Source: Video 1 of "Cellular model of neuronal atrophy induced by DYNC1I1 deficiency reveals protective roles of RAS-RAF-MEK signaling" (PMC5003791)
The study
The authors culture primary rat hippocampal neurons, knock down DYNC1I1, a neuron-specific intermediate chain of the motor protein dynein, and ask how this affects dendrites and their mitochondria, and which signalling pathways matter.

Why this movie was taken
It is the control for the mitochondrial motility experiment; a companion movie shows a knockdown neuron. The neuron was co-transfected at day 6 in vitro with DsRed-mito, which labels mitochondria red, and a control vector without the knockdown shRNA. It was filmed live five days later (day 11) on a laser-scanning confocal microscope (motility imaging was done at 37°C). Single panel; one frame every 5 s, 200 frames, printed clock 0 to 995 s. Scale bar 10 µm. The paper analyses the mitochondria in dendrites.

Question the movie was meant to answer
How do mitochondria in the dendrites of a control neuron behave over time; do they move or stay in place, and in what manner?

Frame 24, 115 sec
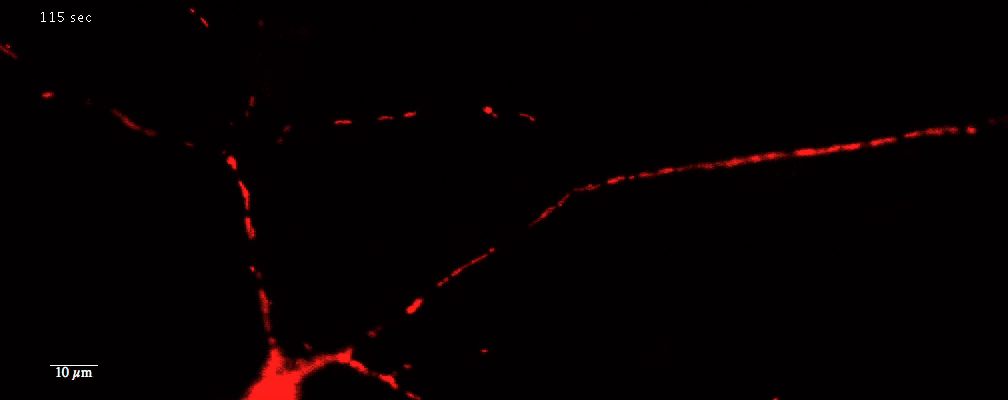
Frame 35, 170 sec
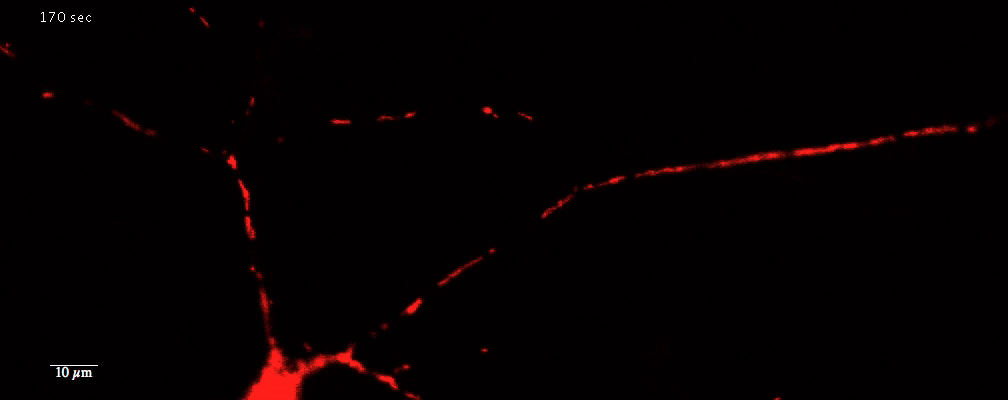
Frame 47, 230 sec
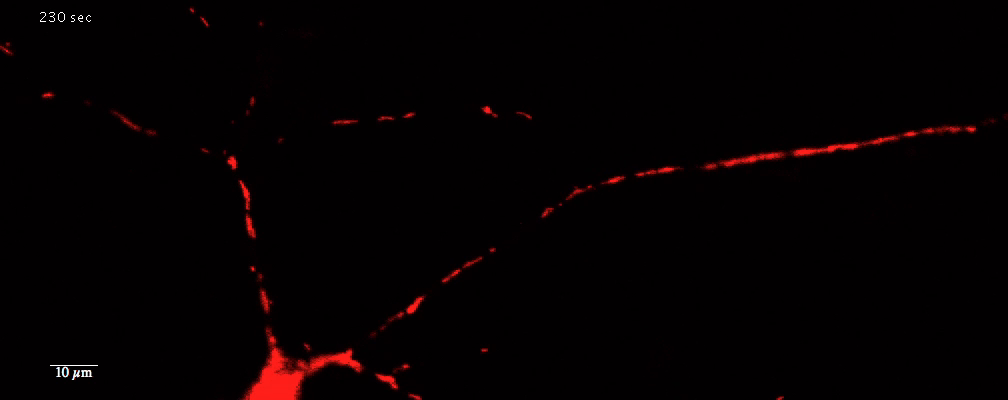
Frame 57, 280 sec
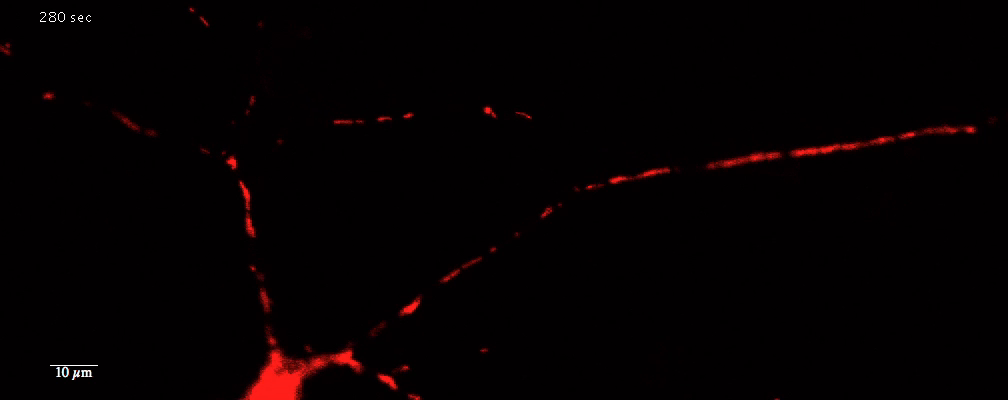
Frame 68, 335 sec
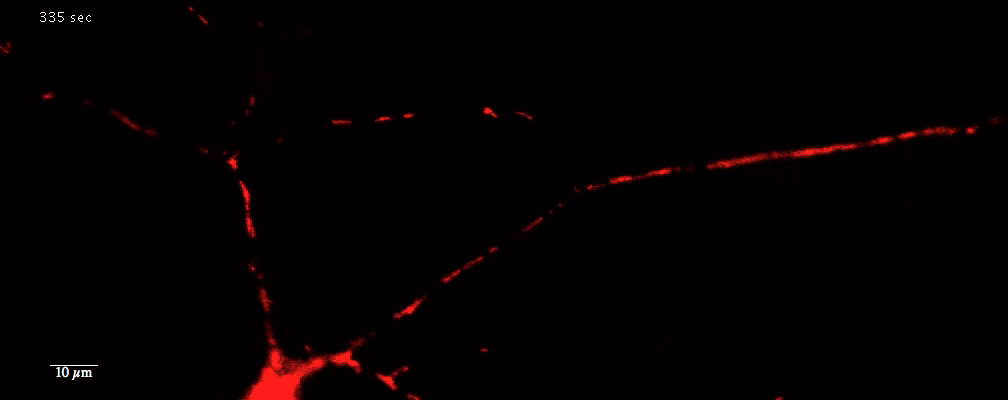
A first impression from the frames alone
Two docked rods join end to end, then the chain parts at a different, more distal site. Seen: until about 195 s a gap separates the upper rod from the lower one. By 225 s they read as one continuous chain, which holds for several minutes. From about 625 to 710 s a short piece separates at the soma-distant end, while the original junction stays closed. Inference: joining at one point and splitting at another would move matrix between stationary organelles without transport, as fusion followed by fission would. The notes report only the later parting and call this stretch nearly unchanged. Docked mitochondria may therefore exchange content while appearing static, which a motility score would miss. Simple overlap of two tips, followed by dimming of a thin neck, remains possible.

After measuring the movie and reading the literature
A mitochondrial piece shifts between two parked neighbours
In one branch of one normal nerve cell, a short stretch of mitochondrion separates from the neighbour on one side and comes to lie against the neighbour on the other; it looks like joining and splitting, but nothing shows that their contents mixed.

This concerns one chain of mitochondria in one control rat hippocampal neuron. Whether contents were exchanged cannot be tested: there is a single matrix colour and no photoactivation, bleaching recovery or perturbation.

The first reader saw two rods join by 225 s, stay joined for minutes, and then part at a more distal place while the first junction stayed closed. The changes exist, but the sequence is different. The gap was faintly bridged at 0 s, dark from about 75 to 195 s, and by 225 s was back to that faint bridge, with the trough only 20-30% of the dimmer flank until about 420 s and about half at 450-575 s. A window following the junction still shows a dip of 0.57-0.75 at 600-700 s and 0.74-0.91 at 700-800 s, against a median of 0.95 inside a single rod. That largely meets the reader's own refutation test, though a constriction within one fused body would look similar.

The distal parting is robust. The upper rod shows no notch there at 425-575 s, begins to dip at about 575-600 s and is dark by 675 s. The piece's trailing edge then moves towards the soma. The upper rod's far tip had already drawn in by about 1.3 µm, but the gap began to fill some 35-45 s before that, so the rod did not simply slide as a rigid unit.

The best reading is that the near part of the upper mitochondrion stretched and crept to the lower rod, then left its own head. A real division of the upper rod is plausible but inferred; weak early notches at the same site would also fit two bodies touching from the start. Fusion with the lower rod is not shown, and in cultured cortical neurons only about one contact in 14 is reported to end in fusion.

The knockdown movie contains one similar transfer seen by eye and in profiles, which my automatic scan failed to flag as a pair. I claim neither a rate nor a difference between conditions.

The source paper analyses motility. Figure 5A matches by eye the long dendrite of this movie, not this one, and the supplement adds no fusion or fission data. Its stationary value is a per-pixel time mean, so slow shape changes are not wholly missed.

Partner changes by stationary neuronal mitochondria are already shown with a content test in fly axons. What remains is one dendritic example without that test.

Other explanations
A. Fusion at the lower junction, then fission at the upper site, with matrix exchange (about 20%). For: the dip becomes progressively shallower and the pieces end as a near-continuous rod. Against: the dip persists, a brightness step remains, no exchange marker.
B. Three separate mitochondria from the start, the middle one moving, with neither fusion nor fission (about 20%). For: weak early notch (0.70-0.86). Against: notch absent for frames 86-115.
C. A thin tubule from the lower rod makes the first faint bridge at about 195-225 s (about 5% as the whole account; about 40% as a first step of another). For: dim tongue at y 212-217 near frames 38-42. Against: blur hides whose tip it is.
D. Focus, bleaching or compression alone (about 5%). Against: drift at most 0.5 px, and bleaching cannot raise the gap from about 13 to 150 counts. Focus or height changes of one rod cannot be excluded in a single plane.

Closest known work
Nearest opened: PMC4705540, stationary axonal mitochondria in fly neurons regularly fuse and divide with moving ones, checked by bleaching recovery. Same: stationary neuronal mitochondria change partners. Differs: axon, moving partner, content test. Left as new: only one dendritic example, with exchange unproven.
PMC4798454 (opened): fission typically follows fusion in neurons; about 1 in 14 contacts in cultured cortical neurons leads to fusion.
PMC3359327 (opened): fusion followed by fission into two new mitochondria in HeLa and mouse fibroblasts; not neurons.
PMC10215794 (opened): review of mitochondrial tubules linking separate mitochondria.
PMC7373250 (opened): review, background.
PMC10923867 (not opened; search summary): fusion-fission balance shapes dendritic mitochondria in CA1.

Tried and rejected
Mass bookkeeping dropped: clipping and a partly saturated bleaching reference make changes of about 10% uninterpretable. Row width too coarse to show a constriction. First long-dendrite kymograph used wrong coordinates, redone. My earlier reading that the junction became nearly flat by 675-700 s was dropped after the moving-window test, as was exact coincidence of tip shortening and gap filling. The automatic event scan includes calls at its time limit and dense traffic, so it gives no rate. A paper on mitochondrial protrusions in neurons, cited in a check, was not found.

